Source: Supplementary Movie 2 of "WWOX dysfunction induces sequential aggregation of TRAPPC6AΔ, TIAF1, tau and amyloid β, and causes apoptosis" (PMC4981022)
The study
The authors examine how the protein WWOX and a short isoform of the vesicle-trafficking protein TRAPPC6A (TPC6AΔ) behave and interact in mammalian cells, and how the growth factor TGF-β1 affects them. They use co-immunoprecipitation, cell-death assays and time-lapse fluorescence/FRET microscopy.

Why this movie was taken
It is one of three movies (1, 2, 3) cited together for one time-lapse FRET experiment. COS7 cells (monkey kidney fibroblasts) transiently overexpress ECFP-tagged TPC6AΔ and EYFP-tagged WWOX; about 24 h after transfection they are treated with TGF-β1 (5 ng/ml) and filmed. The frames are a single cyan panel, so this is probably the ECFP (TPC6AΔ) channel, with the companion movies probably showing the EYFP and FRET channels; the caption does not say which is which. Cyan brightness would then report the amount and location of the tagged TPC6AΔ, not binding. There are 61 frames; no clock or scale bar is visible in the frames supplied, and the frame interval is not stated.

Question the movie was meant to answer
Do the location and distribution of the tagged protein, and the state of the cell, change over time in the presence of TGF-β1, and if so how?

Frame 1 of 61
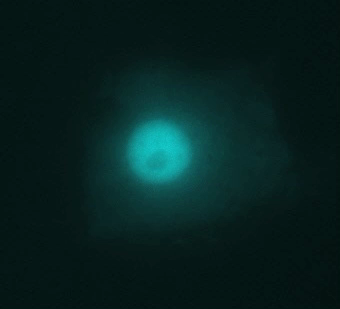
A single COS7 fibroblast is holding most of its tagged protein, probably ECFP-TPC6AΔ, inside the nucleus. The nucleus is evenly bright apart from one region about a fifth dimmer, most likely a nucleolus that holds less of the protein; out-of-focus light fills it in, so how far it excludes the protein cannot be judged. The broad, flat cytoplasm carries only a faint signal. Full-length TRAPPC6A is known as a subunit of the TRAPP complexes, which activate Rab GTPases and may help tether transport vesicles between ER and Golgi (PMC4811894), so one might expect a cytoplasmic pool. A fusion this small (roughly 45 kDa) could cross nuclear pores slowly, but diffusion alone would tend to even it out. The strong nuclear excess, about 2.5 times the cytoplasm just beside it, therefore suggests import or retention, perhaps by a binding partner, although the nucleus's greater thickness exaggerates the contrast, and overexpression may contribute.

WWOX, the co-expressed partner, is an adaptor that binds proteins through its WW domains and is known to occupy both cytoplasm and nucleus. The experiment asks whether TGF-β1 signalling shifts TPC6AΔ between compartments, clusters it or harms the cell. For now the cell looks well spread, with a smooth, round nucleus and no resolvable aggregates, fragmentation or blebbing. This is the starting point, though the time since TGF-β1 addition is unknown.

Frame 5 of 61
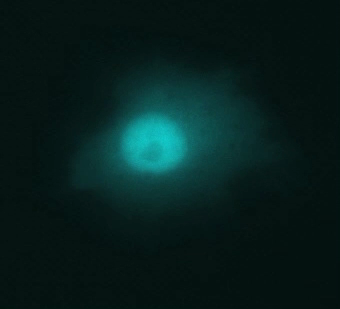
The fibroblast is remodelling its shape while its TPC6AΔ stays nuclear. Over these frames it gradually draws in the broad sheet of cytoplasm below the nucleus and extends a blunt lobe on one flank, so the body becomes longer and narrower. This is probably ordinary actomyosin work, with adhesions released along one margin and the edge advancing at another. TGF-β1 is known to promote contractility and motility in many cells, but without an untreated cell the change cannot be credited to it.

The nucleus shifts slightly away from the retracting side and flattens from round to mildly oval, as expected when the cytoskeleton pulls or squeezes it. The cytoplasm beside it brightens by about a fifth. The simplest explanation is that the retracting cell is thickening there, though a small export of TPC6AΔ is possible; the nucleus does not visibly dim to match. The probable nucleolus remains the dimmest part of the nucleus, and no clusters, blebs or nuclear condensation suggest death.

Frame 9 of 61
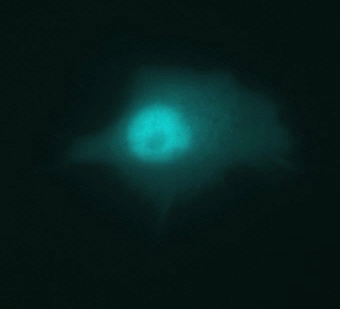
The fibroblast is becoming polarised under tension. It keeps drawing in its lower margin, which now curves inward between a few remaining anchor points, while the flank beyond the nucleus bulges outward as a broad, better-defined lobe. The opposite end narrows into a tail, and a tapering spike is left below the nucleus. The spike first shows faintly around frame 6 and sharpens as the cytoplasm withdraws around it, so it is more likely a tether held by a surviving adhesion than a new protrusion. Brief finer strands at the lobe's lower corner reach furthest around frame 7 and are then drawn in, which fits the same local retraction.

The nucleus moves mainly away from the retracting margin, by about a fifth of its width, and only slightly toward the lobe. Its outline shrinks by about a tenth and its lower edge becomes slightly flattened and dented, probably from cytoskeletal force. TPC6AΔ remains concentrated there and less abundant in the probable nucleolus. Nucleus and nearby cytoplasm both brighten slightly, which favours cell thickening or a focus change over export. No clusters or blebs appear, and TGF-β1's role remains untested here.

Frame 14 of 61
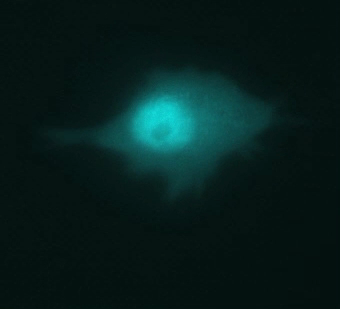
The fibroblast is now contracting from most of its margin, so the lobe I read as part of polarisation was not a lasting front. The lobe holds until about frame 11, then draws back to a blunt point, leaving fine strands that look like retraction fibres: membrane still held by adhesions as the cell body withdraws. The lower tether shortens into a ragged stub with several points. The tail on the opposite side is the exception: it narrows into a thin process whose visible tip moves outward by about half a nuclear width, either by protrusion or as cytoplasm fills a fibre too thin to see before. Actomyosin tension outpacing adhesion would explain the retraction; TGF-β1 could contribute, but so could overexpression or imaging stress.

TPC6AΔ brightens by nearly a fifth in the cytoplasm beside the nucleus as the footprint shrinks, and by only about 6% in the nucleus. That fits the same protein packed into a thicker cell body better than export. The nucleus loses its dent but stays mildly oval, and its bright outline shrinks by about another tenth, probably as the spread cell stops flattening it. The probable nucleolus still holds less protein, and no clusters, blebs or nuclear fragments are visible.

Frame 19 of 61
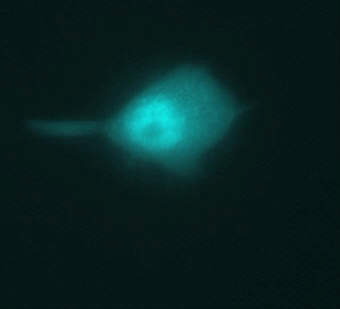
The fibroblast is rounding up, and contraction now outweighs its hold on the substrate along most of its edge. The blunt point left from the former lobe withdraws steadily toward the nucleus, trailing a thin strand that is probably a retraction fibre, while the ragged lower stub is almost fully absorbed. The opposite tail persists as a sharper, brighter process of nearly even width, forked at its tip around frames 16 to 18. That tip creeps outward by about a quarter of a nuclear width, but some of the gain may be faint membrane becoming visible as cytoplasm fills it. A surviving adhesion there probably resists the pull, and the nucleus shifts slightly toward it.

TPC6AΔ brightens by about a fifth in the compact cytoplasm and only about 5% in the nucleus, so the two compartments contrast less. Because the nucleus does not dim, thickening remains the better explanation, though some leakage or export cannot be excluded. The nuclear border becomes harder to pick out against this brighter cytoplasm, yet the probable nucleolus stays as distinct as before, so the cell has not obviously left focus. No clusters, blebs or fragmentation appear, so rounding alone does not establish death.

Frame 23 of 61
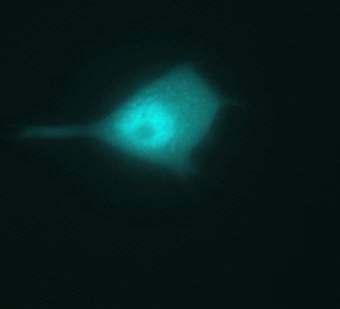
The fibroblast keeps contracting, but now unevenly: its body is drawn toward the long process while the process itself lengthens. The margin opposite the process draws inward and straightens between a few corners, the footprint shrinks by nearly a tenth, and the nucleus moves the same way by a fraction of its width. The process thins and its base tapers more smoothly into the body. Its tip advances by about another quarter of a nuclear width, and its far half roughly doubles in brightness while the part near the body dims, so cytoplasm is shifting outward along it. Either the tip is protruding or a pre-existing fibre is being filled; an adhesion there probably holds while actomyosin contraction pulls in the opposite margin, so this "tail" may now be acting as the leading side. A fine strand on the withdrawing side and another below, visible briefly around frames 20 and 21, are probably retraction fibres.

TPC6AΔ keeps its nuclear excess, and both compartments brighten by about 5%, as expected if the body is still thickening. The probable nucleolus keeps the same contrast as before. The fine cytoplasmic mottling is too weak to call clustering, and no blebs or nuclear fragments appear.

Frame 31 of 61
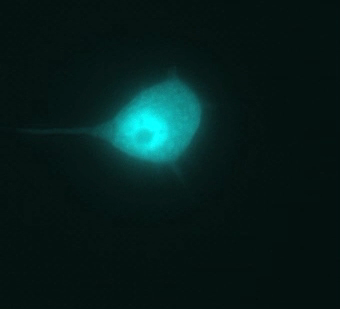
The fibroblast goes on rounding, losing nearly a quarter of its footprint, so the long process now looks more like a tether than the leading side I suggested. Its advance ends at about frame 25. From then its far end stays roughly in place while the far half dims and the shaft thins steadily to about half its width, as expected if cytoplasm drains back into the body while a distal adhesion holds. The opposite margin keeps drawing in and changes from angular to convex. Two corners shrink to fine strands, probably retraction fibres, and the side strand fades. Actomyosin tension is probably still outpacing adhesion.

The nucleus becomes about a fifth smaller in outline and rounder as its TPC6AΔ signal brightens by about 16%, and the cytoplasm brightens by about as much or a little more. Loss of spreading tension probably lets the nucleus grow taller, placing more protein in the light path; in detached stem cells a flattened nucleus rounds within minutes without changing volume (PMC4177564). The summed signal within the bright outline does not rise, so import is not needed to explain the brighter nucleus. Early nuclear condensation remains possible, and from about frame 27 the brightest nucleoplasm reaches the display limit. The probable nucleolus stays distinct, and no clusters, blebs or nuclear fragments show, so death is not established.

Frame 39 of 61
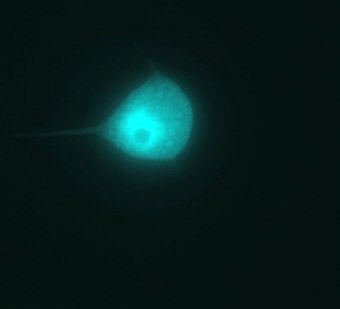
The fibroblast is now held under tension between a few anchors, and by about frame 34 it has almost stopped shrinking. The margin opposite the process still draws in a little, but the upper corner rises and sharpens to match, so the body is changing shape rather than losing area. The strand at that corner leans toward the process, so a surviving adhesion there is probably still pulling. The lower strand weakens from frame 35, with a remnant still detectable at frame 38, as expected if that retraction fibre is being released or resorbed. The process dims and thins further but stays attached, consistent with a nearly emptied tether.

The cytoplasm becomes less uniform. Small, rounded, slightly brighter spots appear, the clearest beside the nucleus from about frame 35 and still there now. They could be early TPC6AΔ clusters, since in COS7 cells depleted of WWOX this isoform forms cytoplasmic puncta (PMC4414138), but small blebs seen from above or local thickening would look similar. TPC6AΔ remains in nuclear excess, about 1.5 times the nearby cytoplasm, and is still scarcer in the probable nucleolus. Much of the nucleoplasm is at the display limit and its edge merges with bright cytoplasm, so condensation cannot be judged, and nothing shows nuclear fragmentation.

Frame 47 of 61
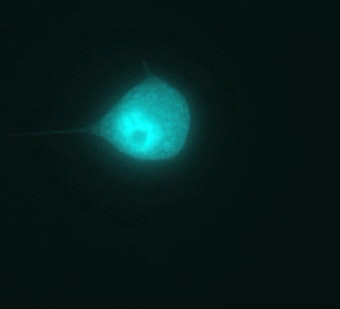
The fibroblast is no longer shrinking: it holds a constant footprint around its two remaining tethers and only redistributes its outline. The upper corner draws down and blunts, leaving a thinner, sharper strand that is probably a retraction fibre still held at its tip, while the lower corner opposite the process rounds off. The process remains attached, so the pull has not broken that distal hold.

The nucleus dims by about 3% and the cytoplasm does not brighten in return, so these frames give no sign of TPC6AΔ leaving the nucleus for the cytoplasm; their contrast stays near 1.5. A slow fall in the whole cell's signal points to bleaching or gradual loss of the protein. The nucleus looks patchier, with dim gaps beyond the probable nucleolus, but much of this is structure re-emerging as the brightest nucleoplasm falls below the display limit rather than a new rearrangement.

The rounded spot beside the nucleus is last sharp at about frame 43 and sinks into fine mottling by about frame 44, although a spot is visible in the same area again by frame 47. That weakens my suggestion of stable early clusters. No clear blebs or nuclear fragments appear.

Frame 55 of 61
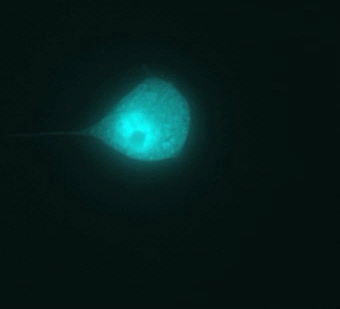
The fibroblast stays at rest under tension, with contraction probably balanced by the long process, since its body keeps the same footprint. The upper strand shortens and fades almost completely, probably as that retraction fibre is resorbed or loses its last adhesion. The process holds at nearly the same thread-like width and brightness, so its distal anchor is not visibly giving way.

The cytoplasm turns more granular. A dim gap opens beside the nucleus, on the side away from the process, at about frame 48, and a rounded, brighter spot next to it becomes clear by about frames 50 to 51. Both persist, with fainter spots nearby and small dim gaps elsewhere near the edge. This partly revives the clustering idea I had weakened, but bright spots beside dim gaps also fit cytoplasm squeezed between TPC6AΔ-excluding vesicles or vacuoles, or surface blebs.

TPC6AΔ keeps its nuclear excess; nucleus and cytoplasm dim by similar small amounts, so export gains no support here. The probable nucleolus remains distinct, and nothing indicates nuclear fragmentation or membrane rupture.

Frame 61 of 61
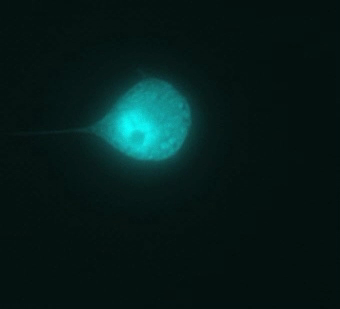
The fibroblast finishes as a compact teardrop, with contraction spent: the last corner opposite the process smooths into a curve, while the footprint does not change. Cortical tension is probably rounding off a margin that has lost its adhesions, and the thin process remains attached as the main visible tether. Only a faint wisp of the upper strand is left.

The rounded spots beside the nucleus persist, and small bright spots with adjoining dim gaps become clearer along the far margin from about frame 58. This supports a lasting granular cytoplasm, but the paired gaps fit vesicles or vacuoles that exclude TPC6AΔ, or small surface blebs, at least as well as protein clusters.

TPC6AΔ keeps a nuclear excess, with less in the probable nucleolus. Across the movie, the cell lost its spread shape and the bright nuclear outline shrank to under half its starting area. The protein stayed mainly nuclear, but nucleus-to-cytoplasm contrast fell from about 2.5 to 1.5, nearly all of it before frame 35 while the cell was contracting. Thickening can explain much of that, though some net export is not excluded. No nuclear fragmentation or membrane rupture appears, so death is not shown, and without an untreated cell TGF-β1's role stays open.

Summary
A COS7 fibroblast stays spread by balancing actomyosin tension against adhesions, and here tension gradually wins. At frame 1 the cell is broad and flat, with the tagged protein, probably ECFP-TPC6AΔ, concentrated in the nucleus and less abundant in a probable nucleolus. From frame 5 the margins retract. A broad lobe forms by frame 9 but collapses from about frame 11, leaving probable retraction fibres by frame 14. The opposite tail becomes one long process: its visible tip moves outward by about a full nuclear width between frames 9 and 25, then it thins into a thread, presumably held by a distal adhesion. The other margins withdraw until about frame 34, after which the teardrop-shaped body keeps a constant footprint to frame 61.

The cytoplasm brightens as the footprint shrinks, probably because the same protein occupies a thicker body; the field's total signal does not rise but falls slowly, as bleaching or protein loss would do. The nuclear excess persists but is less marked, and the bright nuclear outline shrinks to under half its starting area. Rounded spots appear from about frame 35, fade by frame 44, then return from about frame 50, with dim gaps beside them from about frame 48 and along the margin by frame 58. No clock is shown, so rates are unknown.

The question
The movie answers this partly. The cell's state clearly changes, from spread (frame 1) through retracting (frames 14 and 23) to a tethered teardrop (frames 34 to 61). The protein's main location does not: it remains enriched in the nucleus and scarcer in the probable nucleolus throughout, so the nucleolar entry reported for TPC6A proteins under TGF-β1 (PMC4650446) is not seen here. Its contrast with nearby cytoplasm falls from about 2.5 to 1.7 by frame 23 and 1.5 by frame 35, then stays there. Thickening of the cytoplasm could explain this, but nuclear excess falls proportionally more than total signal, so some export is neither shown nor excluded. Late granularity (frames 48–61) suggests a finer redistribution without establishing aggregation. Death is not shown, although rounding with a shrinking nucleus would also fit its early stages. With one cell, no untreated control and no binding readout in this panel, neither a TGF-β1 effect nor WWOX binding can be judged. The companion Movies 1 and 3 show the same cell changing in the same way, so they are other signals rather than controls; Movie 3 begins a few frames later and ends by replaying the start, so its last frames do not show recovery.

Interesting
1. The bright nuclear region shrinks, mostly by frame 31, while the probable nucleolus remains distinct. Movie 1, which is not clipped, shows the same shrinkage and a patchy nucleoplasm already developing by frames 19–35. Lost spreading tension may let the nucleus grow taller, as in detached stem cells, where it rounds at constant volume (PMC4177564), or chromatin may be condensing. I am fairly sure of the smaller outline, but not its cause. Confocal volume measurements with a DNA dye and lamin marker, plus a caspase reporter, would separate these.

2. One process lengthens and fills while every other margin retracts, then drains to a thread, and the nucleus ends near its base. An unusually stable adhesion or microtubule bundle may hold it, and contraction may push cytoplasm into it. The lengthening and persistence are clear; the mechanism is a guess. Paxillin and tubulin imaging, laser cutting of the process, and myosin inhibition would test it.

3. Bright spots and dim gaps appear together late in the cytoplasm, first beside the nucleus and then along the far margin (frames 48–61), and closely matching spots and gaps appear in Movies 1 and 3. That fits volume excluded by vacuoles or vesicles, or surface blebs, though clusters holding both proteins, or spectral bleed-through, would also match. In COS7 cells depleted of WWOX this isoform forms cytoplasmic puncta (PMC4414138). I am fairly sure of the texture and unsure of its identity. Membrane and endolysosome markers, photobleaching recovery, and an ECFP-only control would help.

